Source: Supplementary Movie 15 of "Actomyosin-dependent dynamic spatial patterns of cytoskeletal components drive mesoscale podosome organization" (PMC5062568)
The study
The authors film fluorescently tagged cytoskeletal proteins in living human dendritic cells, derived from blood monocytes, and use image correlation (twSTICS) to map local movement of the signal. Podosomes are small adhesive structures at the ventral membrane, with a dense F-actin core surrounded by integrins and adaptor proteins such as talin; they are grouped in clusters.

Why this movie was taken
To record two podosome components in the same cell. The cell expresses LifeAct-RFP (F-actin) and talin-GFP; no drug is mentioned. Four panels, left to right: LifeAct vector map, LifeAct fluorescence, talin vector map, talin fluorescence. Fluorescence is greyscale, shown as a 10-frame moving average. Arrows give direction; their size and colour give speed (colour bar 0 to 0.30 µm/min). Maps are computed over 10 frames and drawn on images filtered to remove immobile signal. Confocal, one frame per 15 s; printed clock 0 to 21 min. Scale bar 10 µm.

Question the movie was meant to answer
How do the actin and talin signals move within the podosome cluster over time, and how do the two compare?

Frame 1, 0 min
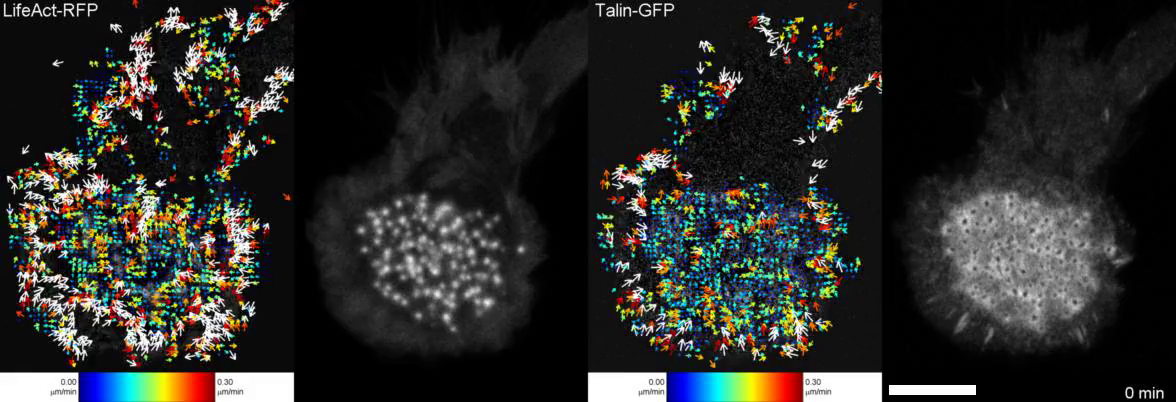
This dendritic cell grips the substrate through a cluster of roughly 90 podosomes. In each one, Arp2/3-driven actin polymerization is known to build a core that pushes against the membrane, while filaments radiating from the core pull on a surrounding ring of integrin, talin and vinculin. Other filaments, crosslinked by myosin IIA, link neighbouring podosomes (PMC6858452), so a cluster could act as a mechanically coupled sheet. The experiment asks whether F-actin moves through this network in a coordinated way, and whether talin, which couples integrins to actin, moves with it.

The cluster is already mature, about 16–17 µm across: LifeAct marks discrete dense cores, and talin fills the space between them, leaving a dark hole at each core. Talin also forms a few short streaks at the cell margin, probably focal adhesions, outside the cluster.

Over this first window of about 2.5 min, actin moves fastest around the cluster, where many vectors exceed 0.30 µm/min and point largely inward, as expected for retrograde flow from the cell edge. Inside, actin moves mostly more slowly, in small patches of differing direction with a few faster streams. Talin within the cluster is slower still, typically about 0.12 µm/min against 0.19 for actin, with fast vectors largely at the margin. One window cannot show whether the two are coupled.

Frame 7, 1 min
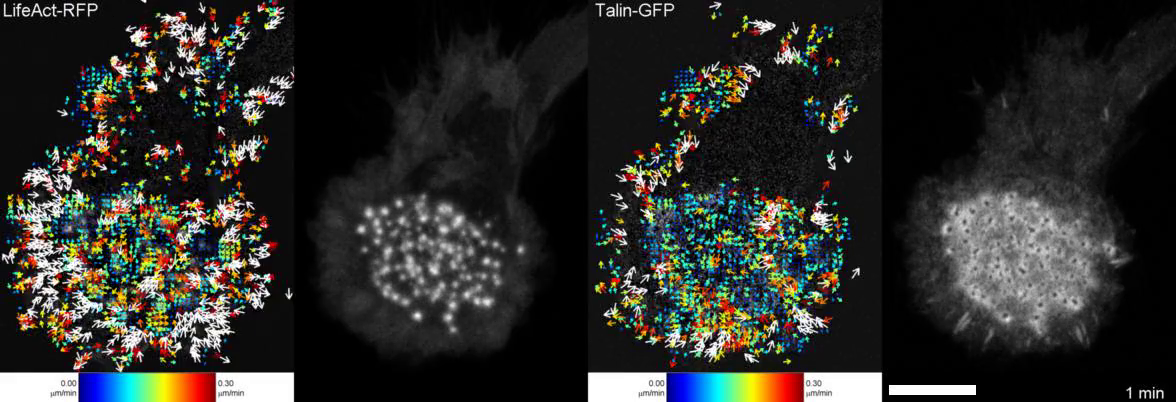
The podosome sheet stays in place while the material in and around its cores keeps moving. Nearly all the LifeAct cores, and the dark holes they leave in the talin, keep their positions, so the vectors inside the cluster probably report small core displacements and filament or intensity redistribution within a standing network, not migration of the cluster.

Around the cluster, actin still flows mostly inward at over 0.30 µm/min, supporting sustained retrograde flow. Inside, faster motion is local and short-lived: a band of fast actin forms across the side facing the cell's extension, then breaks up, while faster patches appear in the centre and toward the opposite edge. Shifting local actomyosin tension could do this.

Talin starts slower but also gains faster patches, notably near that opposite edge, where actin is fast too. Elsewhere the match is partial, so coupling remains unproven. Successive maps share frames, so some persistence is built in.

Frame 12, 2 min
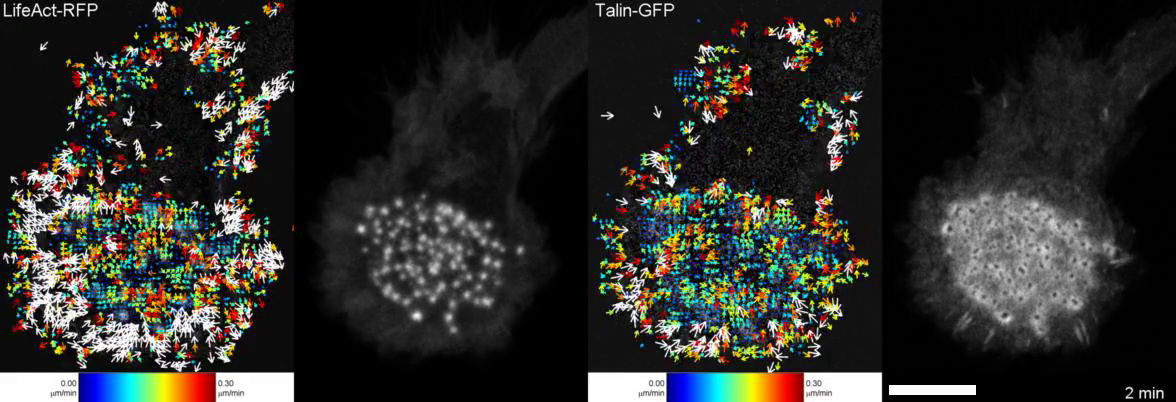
The actin around the cluster now flows inward more coherently, while actin among the podosomes slows. On the side away from the cell's extension, LifeAct vectors above 0.30 µm/min merge into a broad band pointing toward the cluster, and this flow gives way to mostly slow, mixed motion among the cores. The faster central patches fade for most of the interval; moderately fast ones return near the centre and the far edge by its end. Integrin-anchored, interlinked podosomes probably resist the incoming flow, although bright, stationary cores could also weigh the local velocity estimate downward.

Talin shows no comparable inward band: its fast patches near the far edge thin out, and moderate ones reappear scattered through the cluster. At the margin, actin may therefore be slipping past talin, or talin there may be too sparse to track. Inside, both proteins slow and then partly quicken, which hints at coupling without proving it. Most cores and talin holes keep their places, but the visible cores fall from about 80 to 74 as some dim or merge with a neighbour.

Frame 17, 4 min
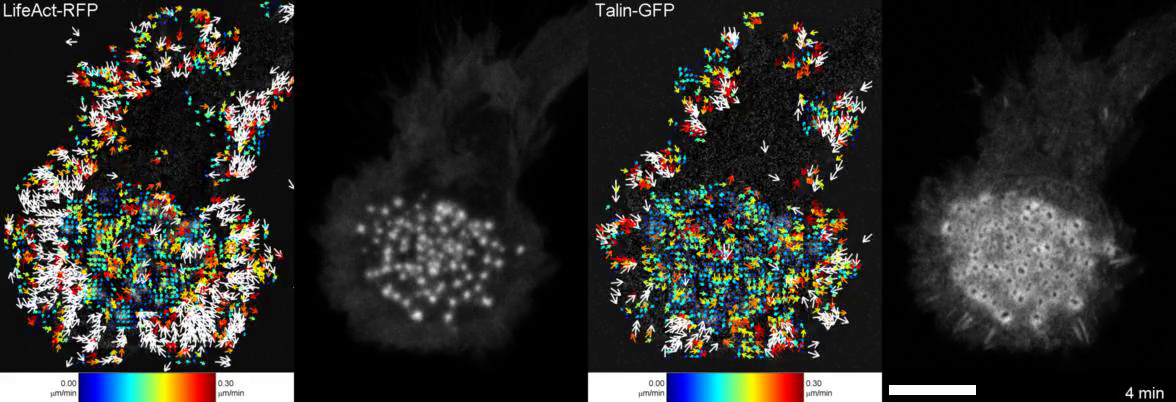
The podosome cluster holds its place while actin keeps flowing in from the cell edge and motion among the cores rises and falls. LifeAct vectors above 0.30 µm/min still point mostly inward around the flanks and far side. Inside, faster actin patches spread through the centre and far half, then mostly fade by 4 min, leaving slow, mixed motion and a small fast group near one flank. Talin also quickens in patches, then slows over much of the cluster, but its patches only partly overlap those of actin. A shared, fluctuating actomyosin pull could produce this similar timing, though overlapping windows make separate pulses hard to resolve.

Along the extension's flanks, both proteins gain fast vectors. Some talin there may be carried with the actin, or the membrane edge may be moving, so slippage past talin cannot describe the whole margin. Nearly all cores and talin holes persist, but one core at the far edge appears to dim, possibly podosome turnover.

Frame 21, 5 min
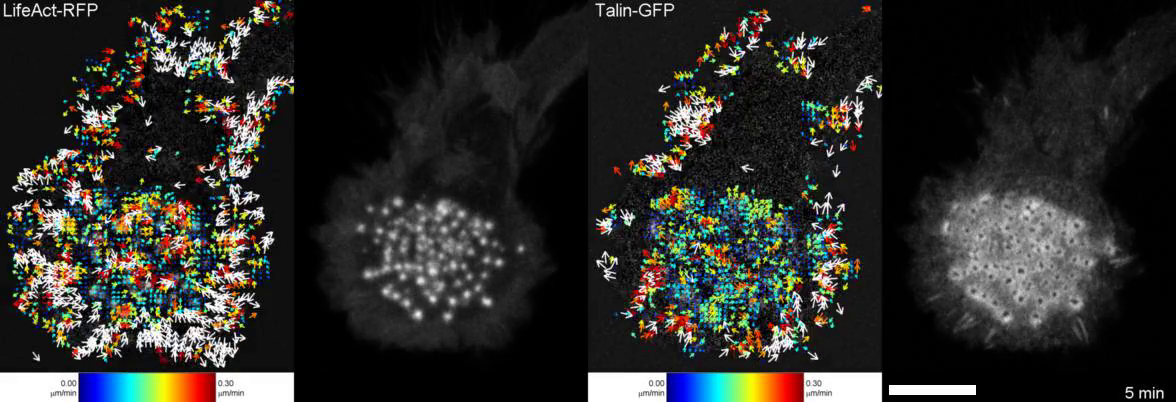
Actin among the podosomes speeds up again while the cluster stays anchored. Fast LifeAct patches appear first on the side facing the extension. Others then form a broken band across the centre, with neighbouring patches often pointing in different directions. This looks like local pulling between podosomes rather than drift of the whole sheet, probably from uneven actomyosin tension or filament turnover.

Talin responds less: most of it stays slow, with moderate patches toward the extension and far side, and faster ones at one corner and flank by 5 min. The match is loose, so actin may be partly slipping relative to the integrin-talin layer.

At the far side, fast inward actin flow narrows to a band nearer the cell edge. Along the extension, talin quickens on one flank as actin there slows, and the opposite flank shows the reverse, which weakens simple co-transport there. The core that was dimming at the far edge is now gone, which supports podosome turnover. A handful of others also vanish while about as many appear, so the number of cores stays near 74.

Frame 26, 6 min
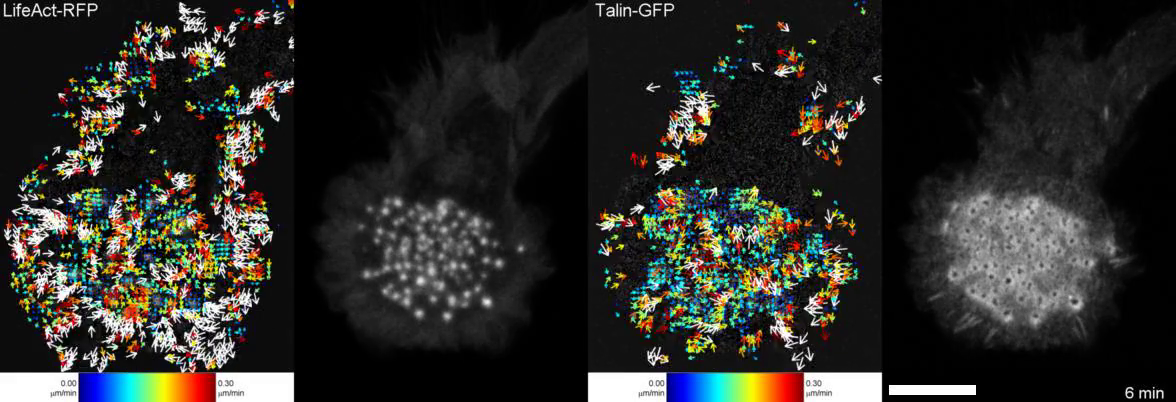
Talin now joins the faster motion inside the anchored cluster, which weakens the earlier suggestion that actin might be slipping past a quieter integrin-talin layer. Talin quickens first among podosomes on the extension-facing side, at about 5.5 min, and by 6 min in the far half as well, with scattered vectors above 0.30 µm/min in both.

Fast actin meanwhile shifts away from the side facing the extension, through the centre and into the far half, where one patch meets the inward flow from the cell edge. Both proteins therefore gain speed in the far half within the same minute, but their fastest patches still match only roughly. Shifting actomyosin tension, passed through filaments linking podosomes to talin, could explain this. So could actin turnover: in a model tested on dendritic cells, actin monomers released and taken up by growing and shrinking podosomes coordinate neighbours (PMC10202956). The overlapping windows cannot establish that actin leads.

The far-side inward actin band becomes more broken. Nearly all cores and talin holes keep their places, so neither protein's motion reflects migration of the sheet.

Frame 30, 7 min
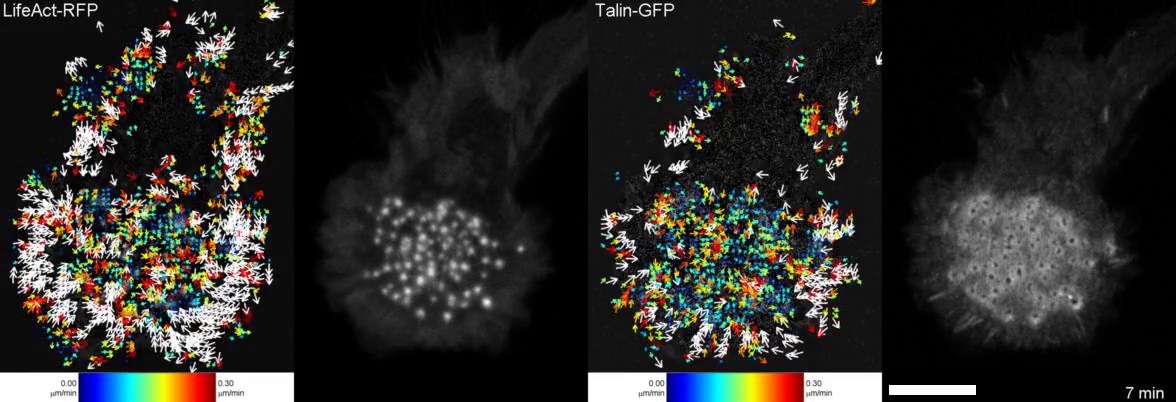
The cell's inward actin flow strengthens around the podosome cluster, reversing the break-up seen a minute ago. LifeAct vectors above 0.30 µm/min merge along both flanks and the far side into a broad, though still interrupted, collar pointing mostly toward the cluster. Actin among the cores is slower than in the collar, but it also quickens: near 6.5 min its fast, mixed-direction patches cover more of the cluster than at any earlier time, then shrink slightly by 7 min. Stronger actomyosin pulling across the network, or faster actin turnover in the podosomes, could produce this.

Inside the cluster talin keeps most of the speed it gained at 6 min. Outside it, talin vectors above 0.30 µm/min gather along the far edge and one flank, many pointing inward alongside actin, so the earlier contrast, in which talin lacked an inward rim flow, no longer holds. Actin may be dragging talin there through integrin adhesions, or adhesions may be sliding; most of the cell edge moves in too little to explain it.

The cores fall from about 76 to 70, mostly by loss at the cluster's flanks, while talin brightens beside one far-corner podosome. The remaining cores and talin holes stay in place.

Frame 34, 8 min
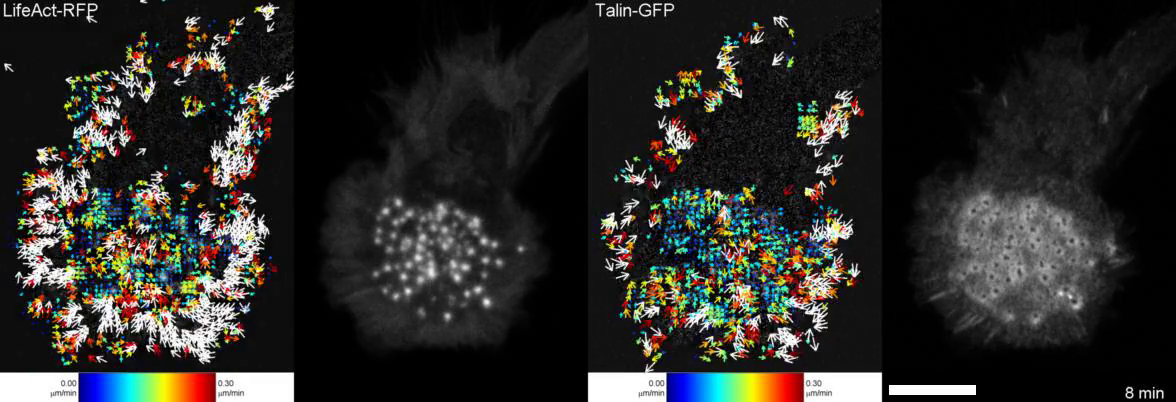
The podosome cluster begins to break down on its far side, while actin and talin largely agree in the rest. About a tenth of the cores go within a minute (70 to 63), several of them from the far half and one flank, and a gap starts to open between the main cluster and the few podosomes left near the far edge. Actin over the vacated ground moves faster than it did when podosomes stood there, about 0.26 against 0.18 µm/min. Either anchored podosomes had been resisting the inward flow, or bright, stationary cores had been lowering the estimate. Talin gathers into bright spots beside one far-corner podosome as neighbours there fade.

On the outermost extension-facing side, most LifeAct vectors drop to slow speeds, apart from one moderately fast patch, and talin there also becomes mostly slow. Toward the centre and far half, both keep faster, mixed-direction patches, with talin quickest near one far corner. Regional differences in actomyosin tension, or in turnover, could produce this shared pattern, though individual fast patches still do not match.

Inward actin flow persists along both flanks and the far side. Talin's inward rim motion first holds along the far edge, then breaks up by 8 min while actin keeps flowing, so any drag on talin there is probably intermittent.

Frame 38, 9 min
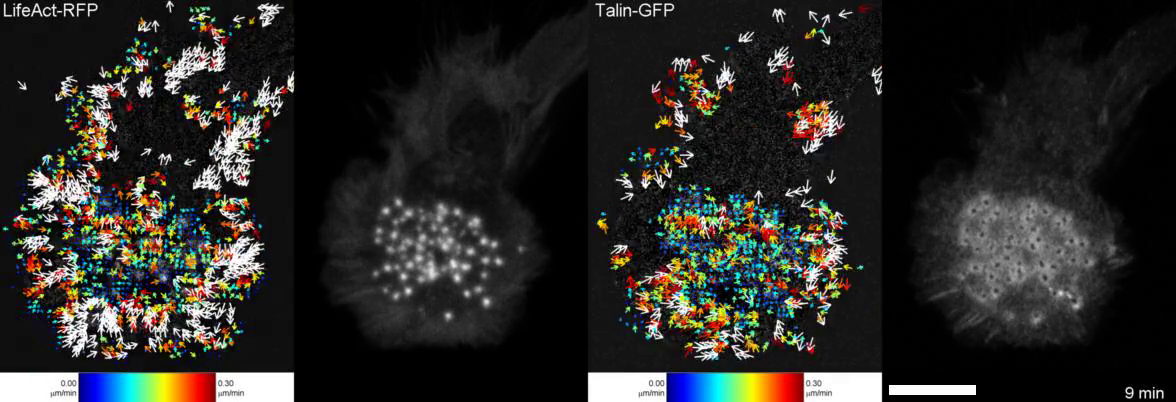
The livelier half of the podosome cluster switches sides, and talin roughly follows actin. Among the cores, fast LifeAct patches leave much of the far half, which falls to mostly slow motion. They persist in the centre and, by 9 min, form a broken band in the half facing the extension. Talin also quickens there by 9 min, with a few vectors above 0.30 µm/min, and slows in the far half. This adds to the case for coupling by region, probably through shifting actomyosin tension, although podosome loss in the far half could also change the motion measured there.

That loss continues: cores fall from 63 to 59, mostly in the far half, and the gap there widens between the main cluster and a few podosomes near the cell edge, which keep bright talin rings. An isolated core at one flank dims too. Beyond the gap, talin streaks near one far corner have lengthened from under 3 µm at the start to roughly 4 µm, so some focal adhesions grow as nearby podosomes disassemble.

Inward actin flow persists but breaks up along both flanks and the far side, and talin's rim motion thins too. On one flank of the extension, talin speeds up beside fast actin, consistent with local drag or edge movement.

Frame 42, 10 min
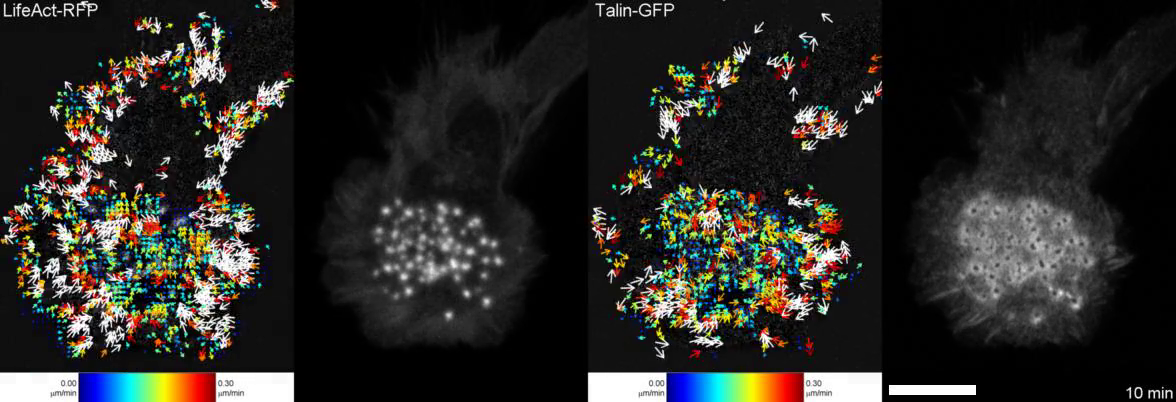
Actin motion among the podosomes becomes more ordered locally, while the main cluster stays anchored. In the half facing the extension, the broken band of fast LifeAct motion gathers into a few streams whose neighbouring vectors point largely the same way, some above 0.30 µm/min, next to slow zones. Actomyosin filaments pulling together on several linked podosomes could produce such streams, although overlapping windows favour persistence.

Talin stays fast in this half, with a fast patch toward one side, and quickens across the middle and far half by 10 min. This extends the regional match seen at 9 min, but the patches coincide only roughly, so tight co-transport remains unproven.

Around the cluster, inward actin flow breaks up further on the far side but stays dense along one flank, so the incoming flow is increasingly uneven. The far-side gap is now almost empty of cores, and the isolated core on that flank has faded until it is barely detectable, strengthening the case for podosome disassembly at the cluster's edge; most cores of the main cluster persist.

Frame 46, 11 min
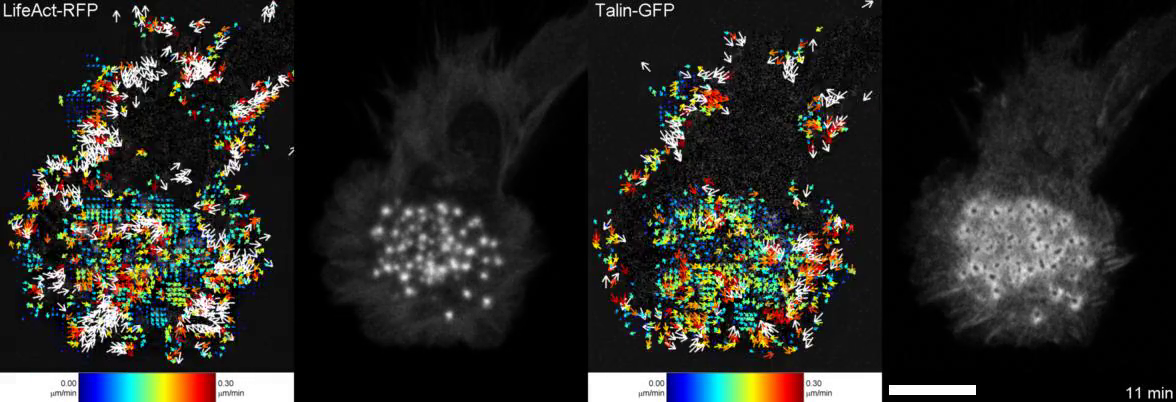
Actin and talin part company inside the podosome cluster, so the regional match of the last two minutes lapses. LifeAct vectors along the edge facing the extension fall to slow, locally aligned motion, but the fast stream just inside it persists, so actin remains quickest in that half, with a further faster patch among far-half podosomes. Talin loses its fast patch near the extension and keeps moderate to fast vectors in the far half and at one side. Where actin is fast now says almost nothing about where talin is fast. Actomyosin tension shifting across linked podosomes should move both, so local filament turnover, or talin exchange that does not depend on actin flow, probably contributes.

On the far side, inward actin flow gathers into two dense streams at the corners, separated by slower motion, then partly thins; on one flank it largely breaks up. Talin shows no equally dense streams there, so any drag on it remains partial. Podosome loss goes on at the cluster's edges, from 58 to 54 cores, and the isolated core on one flank is gone, while the surviving cores and talin holes stay in place.

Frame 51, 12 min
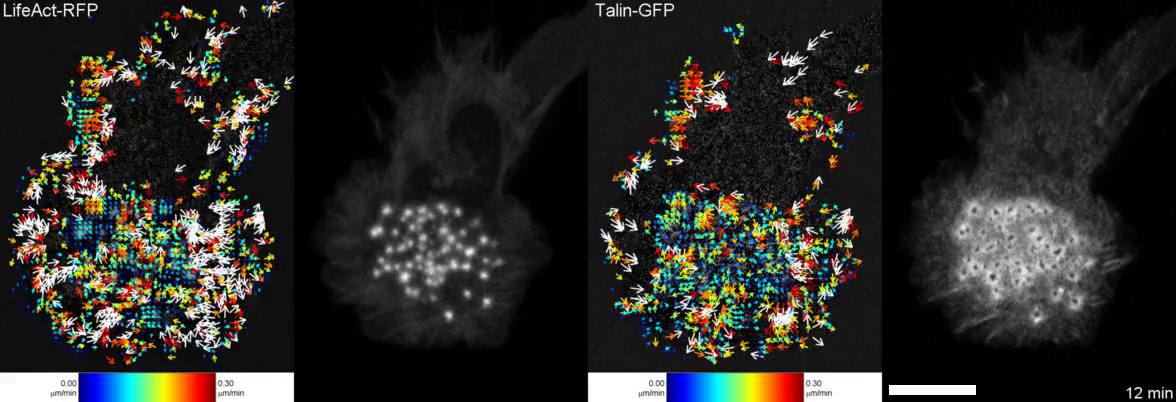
The podosome cluster quiets inside while the cell's inward actin flow shifts toward one flank, and talin follows only the first change. Among the cores, the fast LifeAct stream near the centre breaks up and the faster far-half patches shrink, leaving mostly slow, mixed motion with moderate patches. Talin also loses much of its faster motion in the far half, then regains moderate patches toward the extension by 12 min. This again fits shared, regionally varying actomyosin tension, though turnover of either protein could contribute.

Outside the cores, the two far-corner actin streams thin, while vectors above 0.30 µm/min merge along one flank into a dense band, many pointing inward. Talin there stays sparse and scattered, so actin probably slides past much of it. On one flank of the extension, however, both proteins form a moderately fast, locally aligned patch in the same place, consistent with co-transport or edge movement. On the far side, where podosomes had vanished, two or three new cores brighten in place, while others fade elsewhere, so the cluster is still turning over rather than simply dissolving.

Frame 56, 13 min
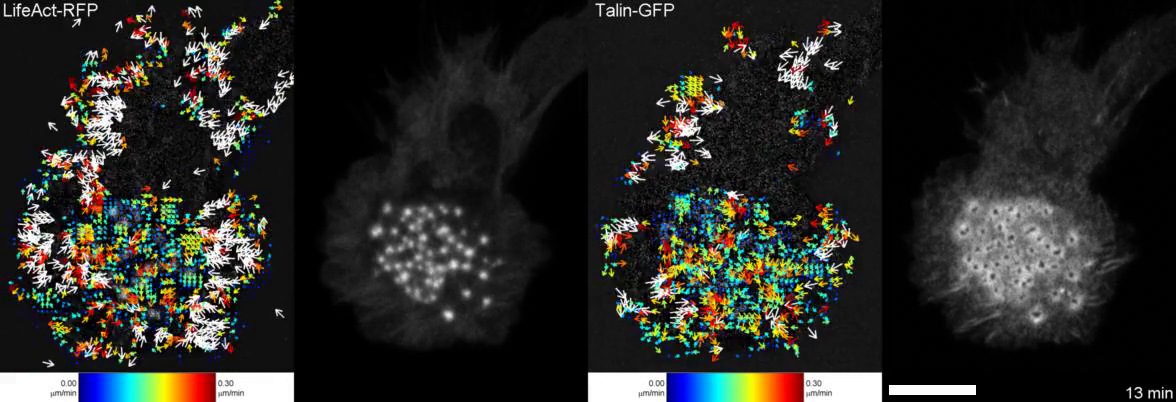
The cell now drives inward actin flow onto both flanks of the podosome cluster, while the cores between them move little. LifeAct vectors above 0.30 µm/min, confined mainly to one flank at 12 min, build on the opposite side too, and the far-side flow thins by 13 min. Both bands end abruptly at the cluster, again suggesting that linked, anchored podosomes resist the flow. By 13 min, small groups of actin vectors near the cluster's sides align at moderate speed, perhaps as incoming tension reaches the outer podosomes.

Talin in the cluster first slows and then partly recovers, with moderate patches through the middle and far half, while actin becomes slower overall. The two levels therefore diverge, but both proteins are quicker in the far half than on the extension-facing side by 13 min, so some regional match remains. Talin exchange at adhesions could add motion independent of actin. Talin's rim motion stays patchy, but both proteins are fast along one flank of the extension, consistent with local drag or edge movement.

Podosomes reassemble on the far side, where several new cores refill part of the gap left earlier; as many fade elsewhere, so the total stays near 51.

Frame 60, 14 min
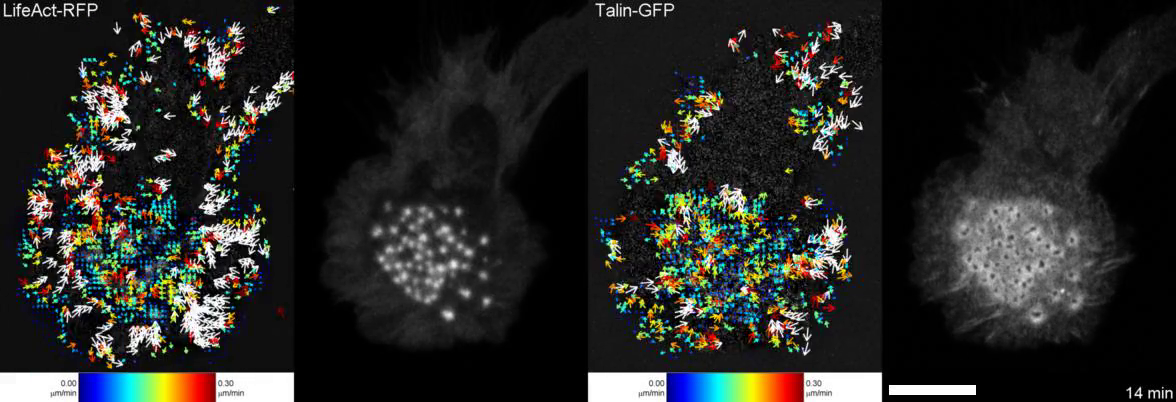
The podosome cluster stays mostly slow inside, and by 14 min what faster motion remains is partly shared. Aligned LifeAct patches along the cluster's sides first quicken beside the incoming flow, one reaching nearly 0.30 µm/min, then break up by 14 min. This fits a brief pull passed to the outer podosomes, probably resisted by their anchored network, though local filament turnover or flow spilling into the analysis area could look similar. Talin loses many of its moderate patches in the centre and on one side, but keeps faster ones on the opposite side and at the edge facing the extension. Actin is also quicker on that opposite side, so the regional agreement is clearer at 14 min than half a minute earlier.

Around the cluster, inward actin flow breaks up on one flank but persists on the other and packs into a dense patch at the adjoining far corner. Talin gains fast vectors on that active flank, consistent with local drag or edge movement, but not an equally dense corner patch. On the far side the refilled group of podosomes brightens further, and the total holds near 52.

